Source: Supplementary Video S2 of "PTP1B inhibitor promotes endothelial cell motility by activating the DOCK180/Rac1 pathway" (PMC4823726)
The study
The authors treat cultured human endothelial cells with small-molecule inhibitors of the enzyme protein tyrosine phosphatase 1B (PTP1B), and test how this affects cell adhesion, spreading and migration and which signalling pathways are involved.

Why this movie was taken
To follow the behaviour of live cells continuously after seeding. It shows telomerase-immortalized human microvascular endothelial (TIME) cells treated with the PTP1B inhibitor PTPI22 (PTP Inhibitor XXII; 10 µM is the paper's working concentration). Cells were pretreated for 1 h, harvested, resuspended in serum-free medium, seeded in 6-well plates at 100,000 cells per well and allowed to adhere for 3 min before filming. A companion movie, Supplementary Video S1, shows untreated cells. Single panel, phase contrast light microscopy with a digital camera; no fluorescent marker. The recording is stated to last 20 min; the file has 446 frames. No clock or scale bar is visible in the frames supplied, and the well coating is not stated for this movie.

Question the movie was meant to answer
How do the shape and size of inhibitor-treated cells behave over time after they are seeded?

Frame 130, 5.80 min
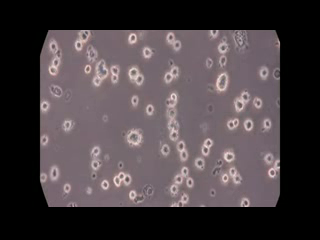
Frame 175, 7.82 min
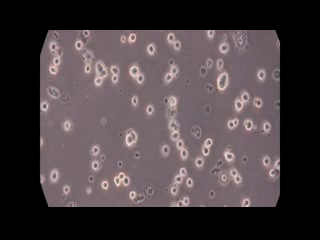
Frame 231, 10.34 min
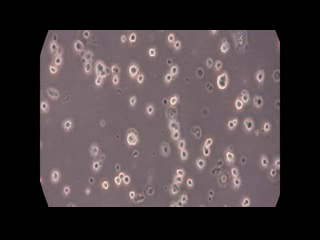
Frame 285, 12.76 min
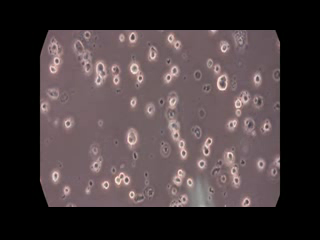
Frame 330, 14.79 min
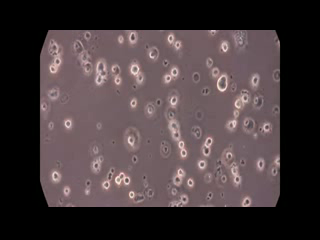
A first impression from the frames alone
Weakly held bodies keep creeping until 20 min, so residual drift can serve as an internal attachment assay. Seen: the pale disc slides slowly and fairly steadily the same way as the early cell creep from about 5 min to the end, while the flat kidney-shaped body close by stays put. A bright round cell at upper right also keeps moving left and down until 20 min. The summary says creep almost ended by 10 min. Inference: if flow or tilt still acts late in the movie, most cells stopped because they gained adhesion, not because the flow stopped. Lasting creep would then mark cells or fragments that failed to form load-bearing bonds. The bright cell's diagonal path could also be rolling or a local flow difference.

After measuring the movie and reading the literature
A few unattached bodies drift until filming ends
After most freshly seeded blood-vessel cells have stopped sliding, about ten bodies in the field keep drifting slowly the same way until 20 minutes, so a weak push is still there, but the cells that stopped mostly had neighbours, so stopping cannot simply be read as sticking to the floor.

What cannot be tested comes first: these files hold no beads, blocking antibody or rotated plate, so the cause of the drift and the reason cells stop stay open.

Seen: freshly seeded endothelial cells land, slide a little and mostly halt within about 10 min. A minority of bodies does not. The pale disc right of the central column travels about 23 px down and left between frame 112 and the end, mean 1.4 px/min; the bright upper-right cell matches it. The kidney-shaped body and a flat textured cell move at most 0.1 px, so the stage is still. Late in the movie, 24 of 119 dark-centred detections move; merged, 10 of 13 groups go down-left (p=0.002). Speeds are uneven but show no lasting decline for the disc, and its motion is directed.

The untreated movie repeats this only in part. Two pale bodies drift down-left and one nearly stops near the end, but only 4 of 7 merged late movers share that heading (p=0.17). An inhibitor effect is therefore unsupported.

The first inference, that a push persists in the treated movie after most cells halt, is well supported. Of 50 halo-bearing cells, 13 moved above 0.7 px/min early and two or three at 9-18 min; six moved at 17-20 min, but only two down-left. Whether the push is flow or slope is unresolved. Speeds of the drifters do not fluctuate together, and no late suspended tracer could be followed.

The second inference, that cells stop because they bond, is weakened by the test I could run. Nine of nine early drifters with a near neighbour slowed, but only one of three isolated ones did; with the untreated movie, 10 of 10 against 3 of 6. Contact and clustering are therefore as good an explanation. Some isolated cells never drifted (4 of 7 treated, 6 of 14 untreated), so holding by the floor probably also occurs, but bonds are untested.

The third idea, an internal attachment assay, fails here. Of 31 treated cells that keep their halo, 29 do not drift down-left late; motion and halo loss are unrelated statistically (p=0.14 and 1.0), and arrest times could not be ordered against halo loss.

The source paper shows spreading areas in Fig. 1C and counts attachment after a wash; nothing on drift was found in the passages, Figs 1 and 4, or the supplement. Dish warpage and meniscus convection already explain such movement. The finding is ordinary: a caution against reading displacement in these movies as cell motility.

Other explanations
1. Stage or whole-field drift: excluded, references within 0.1 px.
2. Stopping by contact with neighbouring cells: about 0.45, level with adhesion; 9 of 9 neighboured against 1 of 3 isolated early drifters slowed in S2. Does not explain isolated cells that never drifted.
3. Flow against slope: not separable (about 50:50). Pale disc and dense cell at equal mean speed favours flow; the same heading of 2 pale bodies in S1 favours slope. No suspended tracer could be followed late.
4. Active crawling or rolling: under 0.1 for featureless discs; rolling not excluded for the bright cell. The persistent cell at (225,60) drifts toward, and ends beside, another body, so contact pull is possible for it.
5. Pull by neighbours: seen in a group of three seeds at (132,70),(135,79),(140,71) moving upward late; not for the isolated disc.
6. Inhibitor effect: no evidence; untreated S1 has similar pale drifters, n = 2.

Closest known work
Nearest: PMC7983807 (opened by keyword): dish warpage and one-directional meniscus convection move seeded cells outward. Same two candidate forces; left over here is only that single bodies can be followed drifting for 20 min in a spreading movie.
PMC11791073 (opened): floating speed of cells near an endothelial layer and adhesion counts in a flow chamber; imposed flow.
PMC13115945 (opened; abstract and introduction passages only): integrin-dependent rolling and arrest under defined shear with blocking controls.
PMC2581916 (opened): initial-contact phase precedes area growth; no drift.
PMC5349612, PMC6310885, PMC6857480: search abstracts only.

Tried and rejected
- Seeds on the aperture border gave false movers; redone with masked background. Neighbouring seeds on one body inflate the Rayleigh p values of; merged census used instead.
- First isolation test counted each cell's own halo as neighbour (0 isolated of 50); redone with tracked cell centres, which ignores halo-free debris as neighbours.
- Too-strict halo filter, 9 cells; output lost; crash in a check.
- Coherent speed fluctuations among drifters: none consistent at 10- or 22-frame steps, 5 points at 45 frames too few. This does not support a fluctuating common flow.
- Arrest time against halo-loss time: jitter and centroid shifts gave no usable ordering; several 'arrests' came after halo loss.
- S1/S2 rates not compared: 26 against 50 cells and a crude halo measure.
- Brightness jumps at frames 331-333 and 364-365 do not disturb the reference tracks.
- Correction: an earlier draft said 7 of 13 early movers kept their halo; the table in a check gives 8 of 13.

